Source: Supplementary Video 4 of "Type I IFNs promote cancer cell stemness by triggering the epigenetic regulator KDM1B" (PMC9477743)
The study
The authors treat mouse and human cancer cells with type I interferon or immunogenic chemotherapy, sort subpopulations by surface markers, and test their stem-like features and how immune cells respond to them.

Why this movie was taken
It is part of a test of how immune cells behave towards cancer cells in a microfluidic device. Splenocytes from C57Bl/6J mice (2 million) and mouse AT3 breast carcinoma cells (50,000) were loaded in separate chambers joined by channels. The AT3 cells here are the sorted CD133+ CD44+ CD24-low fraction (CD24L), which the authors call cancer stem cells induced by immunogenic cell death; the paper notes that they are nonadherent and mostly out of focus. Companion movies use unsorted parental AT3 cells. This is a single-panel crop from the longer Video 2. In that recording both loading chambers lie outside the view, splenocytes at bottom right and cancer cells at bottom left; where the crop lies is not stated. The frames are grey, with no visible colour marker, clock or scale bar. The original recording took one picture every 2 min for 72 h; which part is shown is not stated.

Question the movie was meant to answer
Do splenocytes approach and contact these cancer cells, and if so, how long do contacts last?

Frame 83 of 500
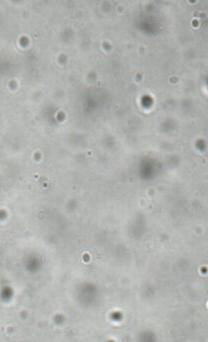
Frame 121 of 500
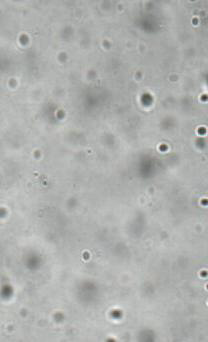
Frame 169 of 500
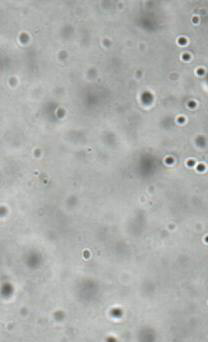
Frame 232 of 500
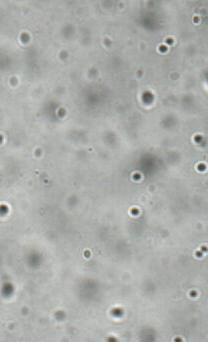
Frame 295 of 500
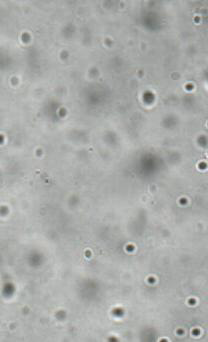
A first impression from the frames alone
Splenocyte advance decays several-fold while random steps stay constant, as in a dying current rather than crawling. Shown: the round movers share one direction. Their advance falls from over one diameter per frame to about 0.2, while their random steps stay near a quarter diameter and no leading edge is resolved. Known: crawling lymphocytes polarise and take directionally persistent steps, and a cell losing motility loses both its advance and its fluctuations. Inference: a decaying current between wells plus Brownian motion explains most of the apparent approach, so arrival in this field cannot by itself be read as chemoattraction. Weak attraction on top of the current remains possible.

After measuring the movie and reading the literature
Splenocytes near stem-like cancer cells mostly drift
In this chip recording the immune cells near the cancer stem-like cells move like inert particles in a slow, fading current with random jiggling, so their arrival alone does not show that the tumour cells attract them.

First, the limits: beads, fixed splenocytes or an empty tumour chamber would decide this, and none exists in the files. What follows rests on two recordings, one per arm.

Did the splenocytes near these cancer cells walk there, or were they carried? After removing stage drift I tracked the round movers. All 86 tracks of at least ten steps run down the image. Their mean step falls from 6.9 px per frame near frame 100 to about 1.6 at the end, about 0.75 to 0.2 of a diameter, and also falls at fixed position. Random steps stay near 2.0 px from frame 141. The observation holds, except that 'over one diameter' fits only the fastest early steps.

The sideways motion looks thermal. One of 86 tracks has significant step memory; simulated walkers with a one-frame memory give 37. Variance grows linearly with lag. The inferred diffusion coefficient, 0.21-0.39 of the free value, suits a lymphocyte-sized sphere near a floor. Axial motion is less clean: 8 of 86 tracks show memory, perhaps from uneven flow.

The crop lies at the right edge of Video 2, in the splenocyte chamber, so the main drift runs along that chamber, not towards the channels. In Video 3, with parental cells, 110 of 110 free tracks go up before frame 220 and 37 of 37 go down after frame 255. Few tracks span the turn, and only one clearly reverses, but both halves of the field turn together. A current is the simplest cause; its source is untested.

One part speaks against the first reading. The leftward, tumour-side drift does not fade, and 74 of 86 tracks share it. It resembles the late parental drift, although the early parental drift is about twice as large. Cross-flow or weak attraction could both explain it. Weak step memory in Video 1 leaves some crawling in the parental arm possible.

The paper calls these splenocytes weakly attracted, and Fig. 5f draws their 24 h tracks running along the chamber. No flow control appears in the passages read. Its counts, contact times and separate competition chip (Extended Data Fig. 4d) are not overturned; splenocytes visibly gather on parental cells in Video 3. What weakens is reading such tracks as migration. The pitfall is in print (PMC10562802); a related chip paper credits drift to sensing (PMC5630614). This is a measured new case of a known problem.

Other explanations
1. Persistent chemotactic crawling dominates (0.07). For: 74 of 86 tracks lean to the tumour side. Against: 1 of 86 with lateral memory; 86 of 86 move mainly or partly along the chamber; constant random steps. 
2. Current plus weak real attraction as a minor part (0.25). For: lateral drift persists as the axial part fades. Against: it is similar in the CSC arm (-0.6 to -1.0 px per 4 min) and late parental arm (-1.0 to -0.55); but early parental drift is larger (-1.7), which favours this rival or a different flow. No significant pull to the one haloed body tested: radial residual 0.16 +/- 0.12 px at 20-40 px, -0.17 +/- 0.29 at 8-20 px; a small pull could be missed. 
3. Stage drift or codec artefact (under 0.01): drift removed, static debris fixed, movers travel hundreds of px. 
4. Cells losing motility (0.02): random steps do not fall, and in Video 2 stay constant to the 34 h stamp. 
5. Later cells only lie elsewhere or nearer a wall: axial speeds do differ between cells (chi2 2.2-4.6), but slowing holds at fixed x. Partial contributor.

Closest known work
Nearest opened: PMC10562802 (naive T cells and CCL21, 2023). It states that gradient devices often 'do not control residual drifts' that wash away weakly adhesive cells, and that unresponsive cells show pure Brownian diffusion. Same: the pitfall and its physics. Differs: not about this experiment. 
PMC5630614 (opened; Organs on chip, 2017): leukocytes in a reservoir-and-microchannel chip described as biased random walks, with drift read as sensing of the tumour gradient. Same: data type and biased-walk description. Differs: in the passages returned, no flow test, decay at constant noise, or reversal. 
PMC6722731 (abstract in search only): gravity-driven chip whose flow declines over 24 h. 
Left as new: the measurement in these two recordings, i.e. decay at constant random steps in the CSC arm and reversal in the parental arm.

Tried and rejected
Time registration of the crop in Video 2: rival peaks near offsets -3 and +98, so no hour is given. Exponential decay time: poorly fixed (314 +/- 66 frames, offset -0.7 +/- 0.8). Pull towards the haloed body: none significant. 
Measurements against a purely thermal reading in the coarser movies: after subtracting neighbours, Video 2 early residual memory is 0.54 axial and 0.15 lateral (n 134), falling to 0.08 and -0.03; parental Video 1 keeps 0.06-0.20 axial and 0.08-0.24 lateral. Lateral variance per lag rises in Video 2 (about 3.6-4.0 to 4.7-5.0), in Video 1 right (3.6 to 7.6 early) and in late Video 3 (5.6 to 12.6). Flow shear, mislinking and 4-min sampling could produce these, but weak crawling in the parental arm is not excluded. Video 1 axial drift changes sign and does not simply decay.

